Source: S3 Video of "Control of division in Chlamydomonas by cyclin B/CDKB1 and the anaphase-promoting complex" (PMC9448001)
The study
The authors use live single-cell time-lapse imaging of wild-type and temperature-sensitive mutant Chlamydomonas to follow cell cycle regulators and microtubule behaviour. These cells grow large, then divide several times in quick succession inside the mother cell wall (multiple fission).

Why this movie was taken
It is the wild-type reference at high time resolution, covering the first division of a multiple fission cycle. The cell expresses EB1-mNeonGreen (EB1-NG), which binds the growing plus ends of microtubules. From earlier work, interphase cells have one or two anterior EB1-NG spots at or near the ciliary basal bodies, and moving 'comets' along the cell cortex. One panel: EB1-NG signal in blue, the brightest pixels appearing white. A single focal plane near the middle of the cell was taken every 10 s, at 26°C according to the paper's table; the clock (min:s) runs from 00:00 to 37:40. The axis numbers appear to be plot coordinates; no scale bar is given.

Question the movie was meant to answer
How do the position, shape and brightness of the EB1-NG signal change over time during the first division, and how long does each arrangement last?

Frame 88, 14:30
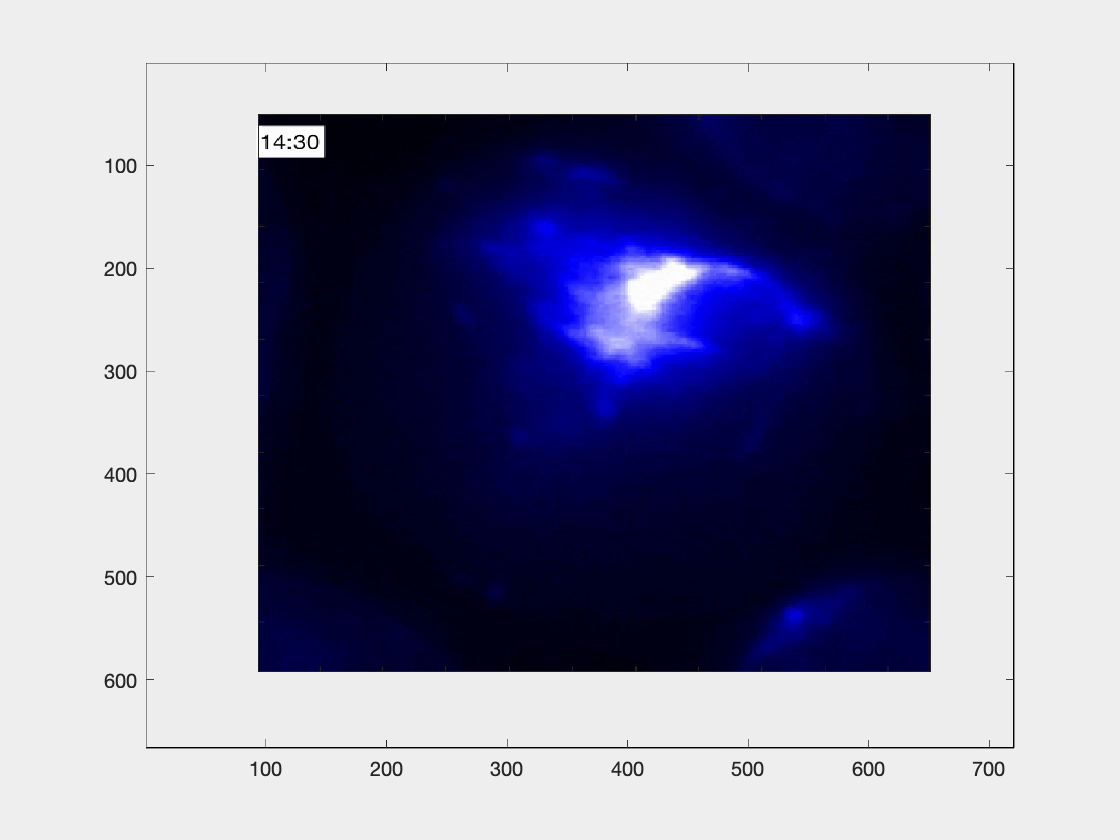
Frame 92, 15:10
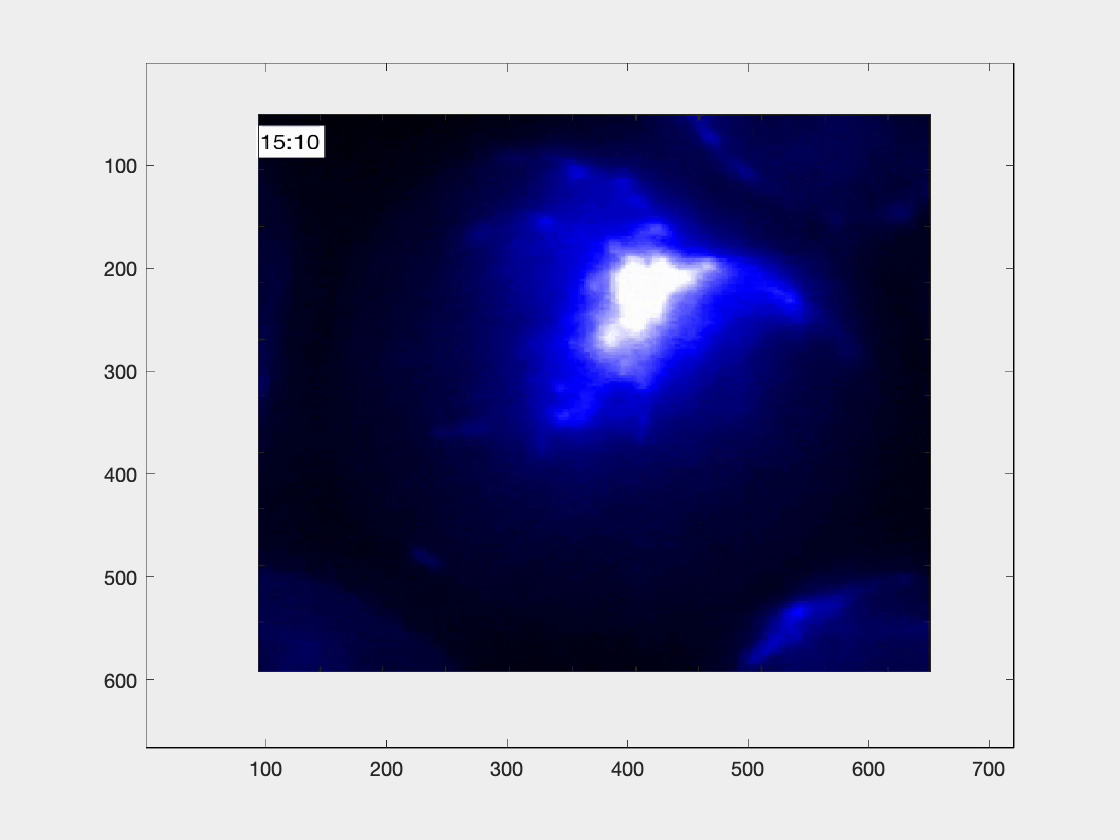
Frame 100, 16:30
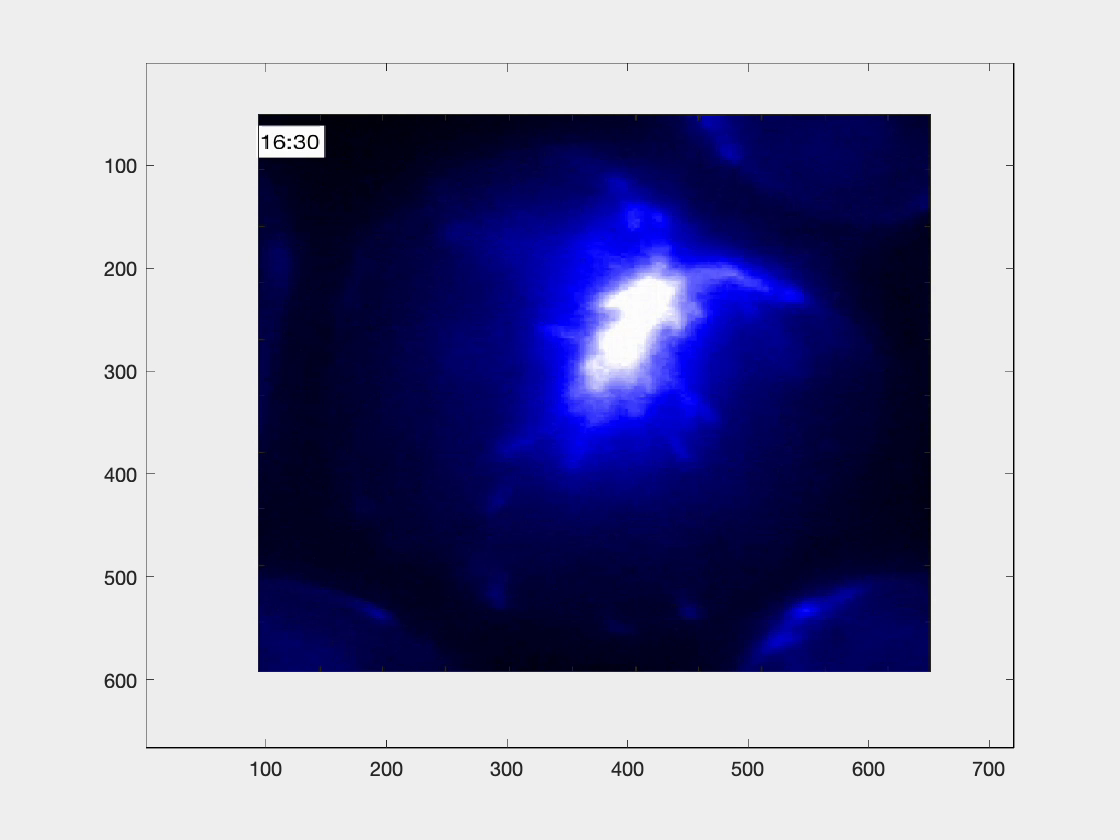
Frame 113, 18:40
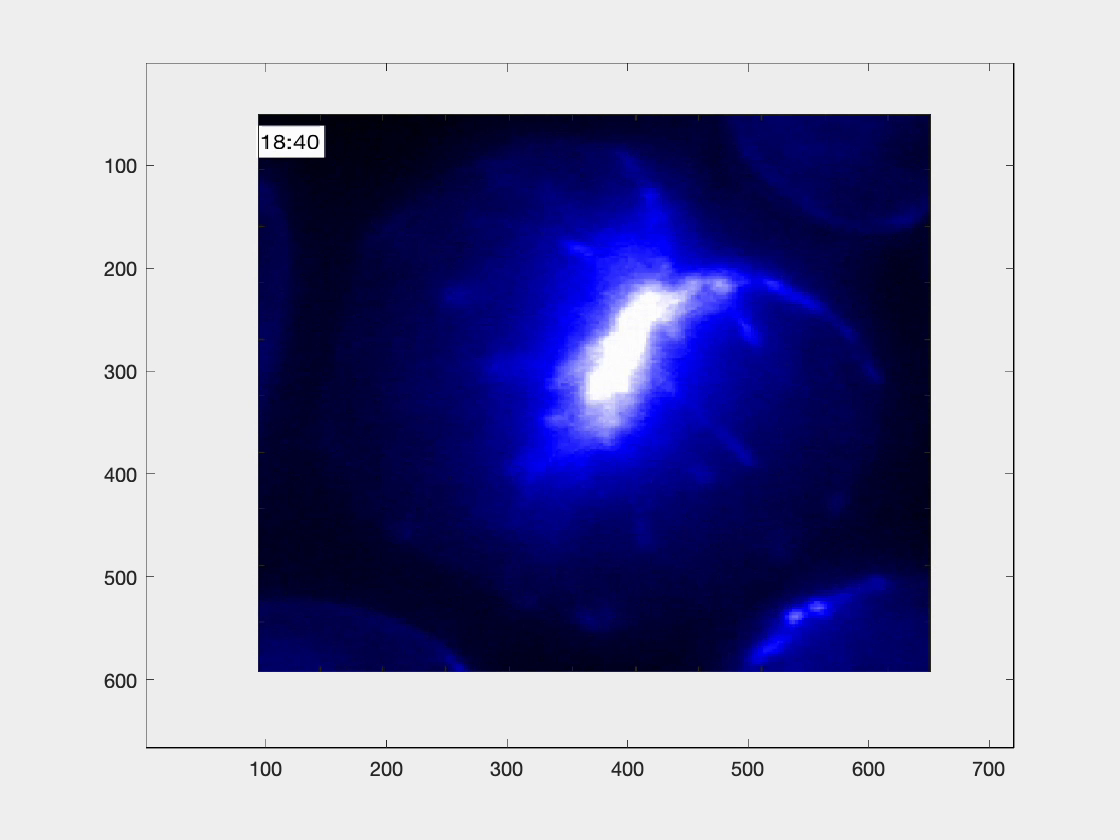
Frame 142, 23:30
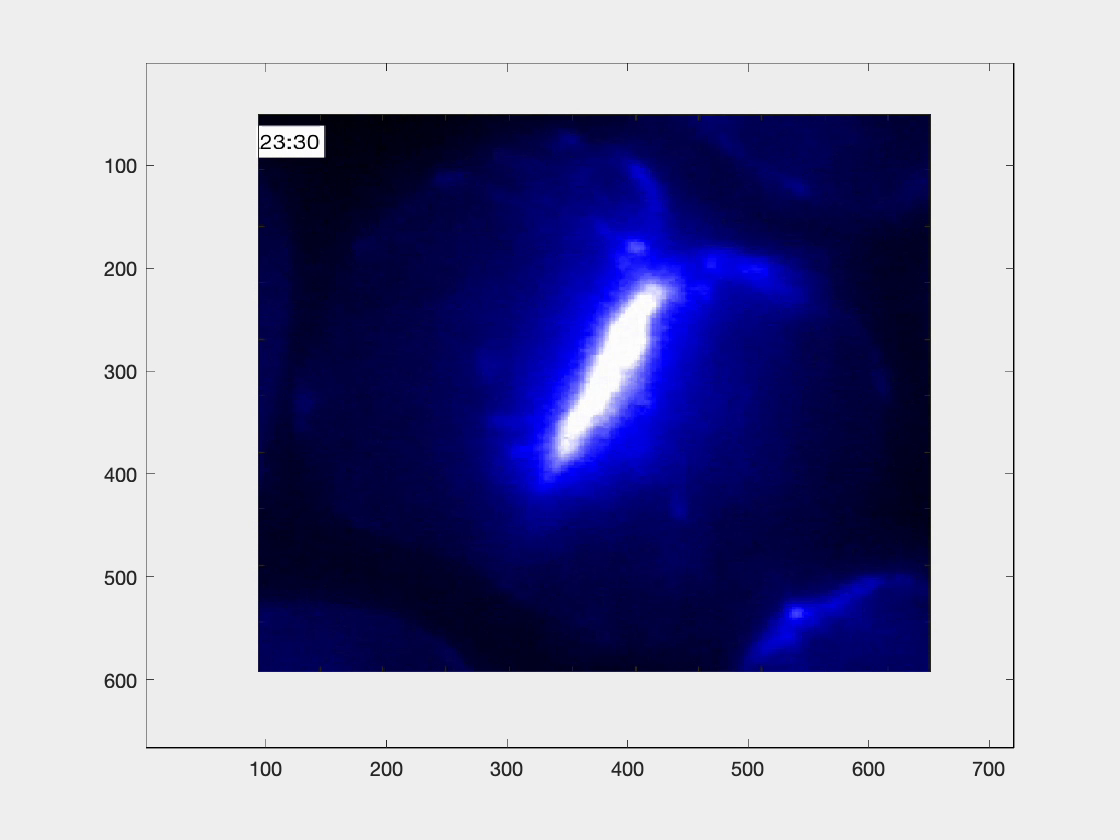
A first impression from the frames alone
The dominant anterior EB1-NG focus does not return as two daughter foci; spots instead appear closer to the furrow end of the band. Seen: before mitosis one focus dominates, and two strong foci precede the spindle. After 14:30 no comparable polar focus reappears during the remaining 23 minutes. The surviving polar spot at 14:30 is followed by a discrete bright spot nearer the band on the same arc at 15:00, then nearer still at 16:00. Spots recur close to that last place at 18:10 and 21:30. On the other side, patchy signal also comes to lie next to the band's anterior end, and by about 20:20 both sides form a fork there. Known: basal bodies and their rootlets are linked to cleavage furrow placement in Chlamydomonas. Inference: the spots may mark the daughter basal body regions moving back toward the furrow, so the fork would be two organising centres beside the cleavage plane. My notes read these spots as comets or cortical growth, which remains possible at 10 s sampling.

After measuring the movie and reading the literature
Microtubule tips mostly move outward beside new furrow
In one filmed Chlamydomonas cell, the two bright microtubule-tip spots seen before the first division do not visibly return within about 23 minutes, and wherever movement of the smaller spots beside the new furrow could be resolved it ran away from the furrow, as ordinary growing microtubule ends would.

Two tests the idea needs cannot be run or went against it. No movie carries a centriole marker, so no spot can be identified as a basal body. And the arc spots do not pass as one persistent body: the best track is no more continuous than shuffled frames (p=0.16).

In Chlamydomonas a bright spot of EB1, which labels growing microtubule ends, sits at the cell's anterior. It splits before mitosis and a spindle forms between the halves. The first reader noted that these spots do not return afterwards, and proposed that smaller spots near the furrow are daughter basal body regions moving back to it.

The first half holds in this cell. Outside the furrow band, saturated signal vanishes from the right arc after frame 87 and stays absent to the end. The band itself is saturated, so a focus hidden in its tip is possible. By eye, 3 of 3 cells in S4 and S9 also show no early return, as do the paper's Figs 6, 7 and 12. The fork is real at about 20-22 min, with a clear counterpart in 1 of 2 S9 cells.

The second half is weak. The named spots do step inward, at 146, 130 and 96 pixels, and the track's inward slope is unusual (p=0.003). But most frames hold several spots and the brightest keeps switching. Injected persistent spots as bright as those named were found in 8 of 8 trials; spots half as bright were missed. So a bright persistent body is unlikely, a dim one possible.

Where direction is resolved it is outward: 10 of 21 arc segments across both flanks, inward in none, no direction in 11. Inside frames 88-156 the count is 5 of 14. With fixed arc geometries only 2 of 9 are outward, again none inward. The interphase control did not show a direction, so the method's directional power is unproven.

The simplest reading is ordinary comets. The paper reports that they are suppressed only while the spindle exists and Fig 11 arrows them two to four minutes later. An organising region near the furrow end would fit rootlets marking the furrow, but that is inference, and the authors decline to equate EB1 poles with basal bodies.

What is left as new, beyond the source paper, is the outward bias of comets beside the furrow in one cell, and a possible early shift of their source. The two earlier EB1-NG papers it cites were not opened and may already show this.

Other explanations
1) One persistent daughter basal-body focus moving to the furrow, about 10-15%. For: inward slope (p=0.003). Against: continuity p=0.16 although 60-unit persistent spots are detected in 8 of 8 injections; several spots per frame; 0 of 21 segments inward. A dim spot (15-30 units) would be missed.
2) A diffuse organising region that shifts furrow-ward in the first 3 min while comets leave it, about 25% and compatible with the best explanation. For: inward slope together with outward comets. Against: the arc changes shape as the furrow opens; the inner arc is unresolved; a chance ordering of separate comets is possible.
3) Focus or plane change hiding persistent foci, about 10%. For: single plane. Against: S9, described as having z-stacks, also shows no early foci in 2 of 2 cells by eye.
4) Photodamage or bleaching as the cause, under 5%: the band stays saturated and neighbours change modestly, though the paper says 10-s imaging harms later divisions.

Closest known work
Nearest opened: PMC9448001 (source; passages). Same: focus splitting, loss, furrow line, comet return. Left over: direction of the arc comets in this one cell.
PMC4888484 (opened, review passages): four-membered rootlets stay with basal bodies through mitosis and mark the furrow. Supplies the organising-region idea; no live EB1.
PMC3273483 (opened, passages): in fixed Chlamydomonas IFT27's basal-body pattern is gone during furrowing, IFT27 lies in the furrow and later returns to basal body regions. Similar relocation, different protein.
PMC3540033 (opened, passages): furrow placement depends on centrin and rootlets. No live dynamics.
PMC1174865 (opened, passages): centrin mutant; not close.
Not opened: the source's refs 55 and 57, earlier EB1-NG studies that may already show this.

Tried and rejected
Single-spot tracking: passes the row-roll null (p=0.012), which only shows that bright spots share positions, but not the frame-shuffle null (p=0.16). Injection control gives its power. Fixed arc geometries: slope persists (p=0.01-0.05), continuity still fails, outward motion weakens to 2 of 9 segments. Interphase cortex control: correlated signal but no clear direction, so it does not validate direction. Left-flank tracking sat on an edge and was discarded. Ten literature searches found no closer live study.
Cannot be run here: centriole marker, faster sampling, z-stacks of this cell.

